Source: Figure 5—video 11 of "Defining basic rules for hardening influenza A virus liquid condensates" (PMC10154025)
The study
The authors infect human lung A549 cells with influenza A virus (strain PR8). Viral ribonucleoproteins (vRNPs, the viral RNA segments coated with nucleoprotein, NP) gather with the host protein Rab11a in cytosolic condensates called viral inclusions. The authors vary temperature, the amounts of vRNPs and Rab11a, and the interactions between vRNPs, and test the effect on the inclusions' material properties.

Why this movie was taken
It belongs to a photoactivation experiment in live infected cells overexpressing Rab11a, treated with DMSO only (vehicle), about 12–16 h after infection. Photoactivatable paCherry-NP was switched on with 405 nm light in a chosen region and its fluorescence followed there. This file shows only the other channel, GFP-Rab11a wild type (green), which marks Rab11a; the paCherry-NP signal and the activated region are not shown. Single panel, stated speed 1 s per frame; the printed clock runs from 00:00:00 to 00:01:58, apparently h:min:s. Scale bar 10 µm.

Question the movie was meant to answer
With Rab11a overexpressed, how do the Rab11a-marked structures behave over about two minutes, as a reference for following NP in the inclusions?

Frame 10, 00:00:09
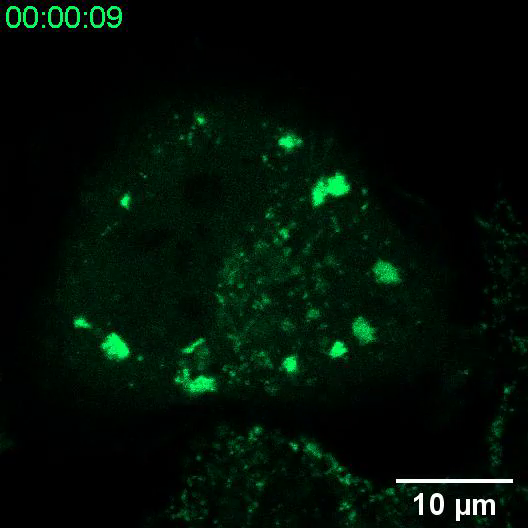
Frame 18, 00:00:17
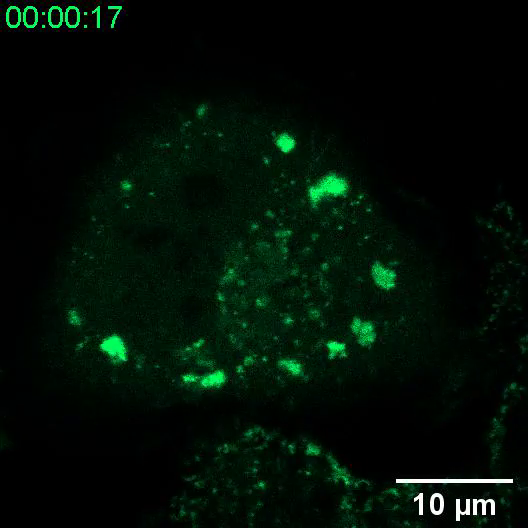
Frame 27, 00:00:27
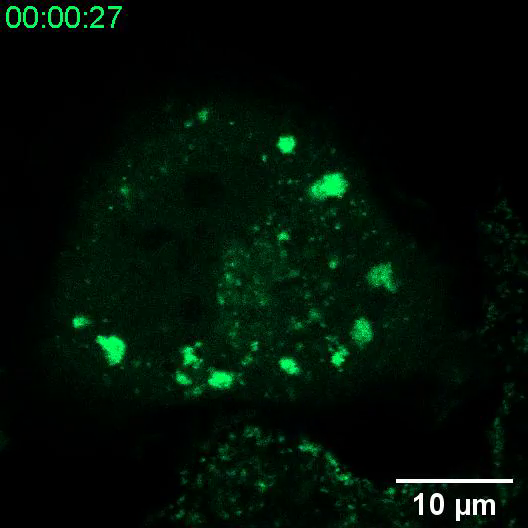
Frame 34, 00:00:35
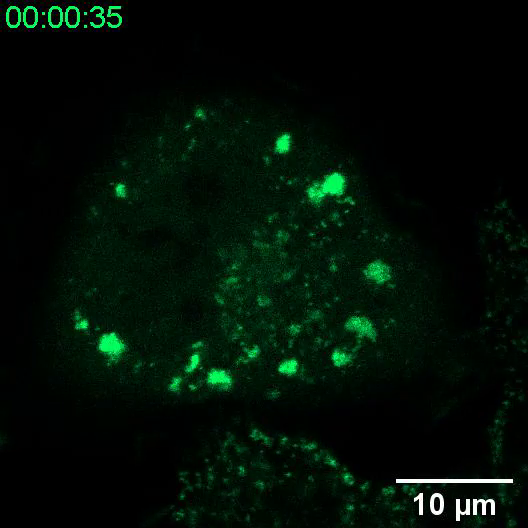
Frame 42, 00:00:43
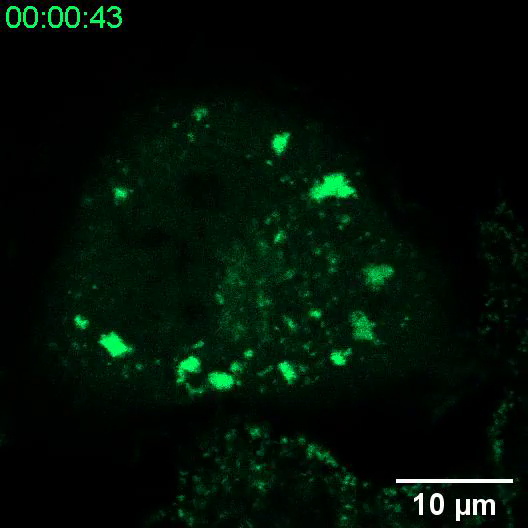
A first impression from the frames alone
NP may leave an inclusion and reach its neighbour without matching Rab11a return. From my notes on the companion recording, not visible here: activated NP falls in the two inclusions and rises in the adjacent one within about 35 s. Seen here: over the same period the dimmed inclusion's GFP-Rab11a does not clearly recover, although a faint strand lies between the two bodies at about 32-35 s. Inference: vRNPs may exchange partly independently of Rab11a membranes, or traffic may be one-way. Stray 405 nm light or focus change could mimic the NP rise.

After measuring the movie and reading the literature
Viral protein and Rab11a mostly move together
In the one influenza-infected cell filmed, lit-up viral nucleoprotein does reach a neighbouring inclusion, but most small nucleoprotein-bright bodies around it also contain Rab11a, so the claim that the protein travels without Rab11a is not supported.

What cannot be settled comes first: this is one cell with one pulse, display-scaled files, no bleaching control for activated NP and no photoactivatable Rab11a.

The 405 nm pulse at 8 s lights up paCherry-NP in two inclusions and bleaches GFP-Rab11a in both. Arriving fresh material should then raise green as activated NP leaves. The first reader saw NP reach a neighbour while green did not return, and suggested partly separate or one-way traffic.

The NP gain is real: 8.7 before the pulse, 42 at 27-46 s, with two of four farther inclusions flat. About a quarter of it is there in the first post-pulse frame, when nearby cytosol also brightens. Stray light or fast NP could do that, and 1 of 1 other cell measured shows an early rise round its activated zone. The clearest later gain is a step between 25 and 27 s, with a red-bright body beside the neighbour that is also strongly green. That it came from the lower inclusion is inferred; only 74 of 111 frames are distinct.

Is that body typical? Among small NP-bright bodies outside these inclusions, 20 of 30 detections in frames 9-42 and 28 of 29 later carry clear GFP, against 8% and 12% at matched random points; none is detected before the pulse. Detections repeat the same bodies. Against my reading, 49 of 157 fainter early detections have almost no GFP. Bleached Rab11a and noise could explain them, but so could Rab11a-poor carriers.

The missing green return does not decide. Equal exchange of both labels predicts 2.7-3.5k units; the pulsed inclusion gained 1.4-2.3k and the neighbour lost 2.5-3.2k, SD 2.7-4.3k. Zero return fits as well. One-way traffic fails in the single late event: the neighbour breaks up and pieces join the lower inclusion, whose green total rises from 62.5k to 81.9k.

A loose end also counts against me: in the upper inclusion NP halves over 110 s with no green recovery. Whole-cell NP signal falls about 41% without accumulating elsewhere, so bleaching may explain much of it; this is untested.

The paper shows this transfer in Figure 5E and calls it transfer to the inactivated region, without comparing Rab11a. Piecewise exchange, fusion and fission are established. The finding is ordinary. One caution remains: the pulse bleaches the GFP to which the NP decay is described as normalised.

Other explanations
1. NP exchanges partly independently of Rab11a membranes (about 12%). For: over 110 s A loses 54% of its NP while GFP stays at 136; if all that loss were one-for-one exchange, GFP should reach about 168. NP to Rab11a ratio in A falls 1.72 to 0.87. For: faint GFP-poor NP detections, 49 of 157. Against: most brighter bodies carry GFP, and bleached Rab11a makes faint bodies look GFP-poor. Against: NP signal above pre-pulse over the whole cell falls about 41% (312k to 184k) without accumulating elsewhere (361k to 336k), so much of the loss may be bleaching or signal below display level. Cherry-NP in video 6 fades to 0.71 luminance, on different settings.
2. Stray 405 nm light or out-of-focus glow makes the whole NP rise in C (about 5%; likely for the first part). Against: the step at 27 s.
3. Focus or shape change of C (about 8%). For: C changes shape at 24-34 s. Against: its GFP falls (171 to 155) while red rises.
4. Only one-way traffic, B to C (about 3%). Against: late merging of C pieces into B.
5. GFP recovery hidden by imaging bleaching (about 2%). Against: most unpulsed inclusions lose little GFP.

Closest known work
PMC10154025 (source, opened): nearest; same cell and same NP transfer in Figure 5E, Rab11a not compared.
PMC6456594 (passages opened): inclusions fuse, divide and constantly exchange small material; NP FRAP of whole inclusions very variable, 61±39% within 60 s. Passages read give no Rab11a FRAP.
PMC10695400 (passages opened): Rab11a-marked inclusions exchange material with fusion and fission on the ER; single-membrane vesicles carry Rab11a and vRNPs, double-membrane vesicles mostly vRNPs. No paired NP/Rab11a pulse-chase in the passages read. The Rab11a-poor vesicles leave room for rival 1.
Left as new: only a count, in one cell, of Rab11a in NP-bright bodies after a pulse; it confirms the expected picture.
PMC5680169, PMC12286409, PMC6946661, PMC3120830, PMC8136845: search abstracts only, not opened.

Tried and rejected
Expected GFP return from the full NP loss (154-168 against 127-150 observed) first looked like independent exchange; not accepted because whole-cell NP signal falls about 41% without appearing elsewhere.
The strand at 34-35 s as the route: the NP step comes earlier.
B's late GFP rise as gradual recovery: it coincides with pieces of C merging in.
Red peaks 5 px from B at frames 21 and 25 with R/G above 4: on B's edge with GFP near background, treated as edge blur.
Mask-mean GFP alone: biased by clipping and thresholding, so totals and brightest-pixel means were added.
The first run of the body count gave no output and was rerun on a crop.
Video 6 as bleaching control is only qualitative; fig6-video3 was opened but not analysed. Videos 5, 8, 9 and the other Figure 6 FLAPh movies were not opened.

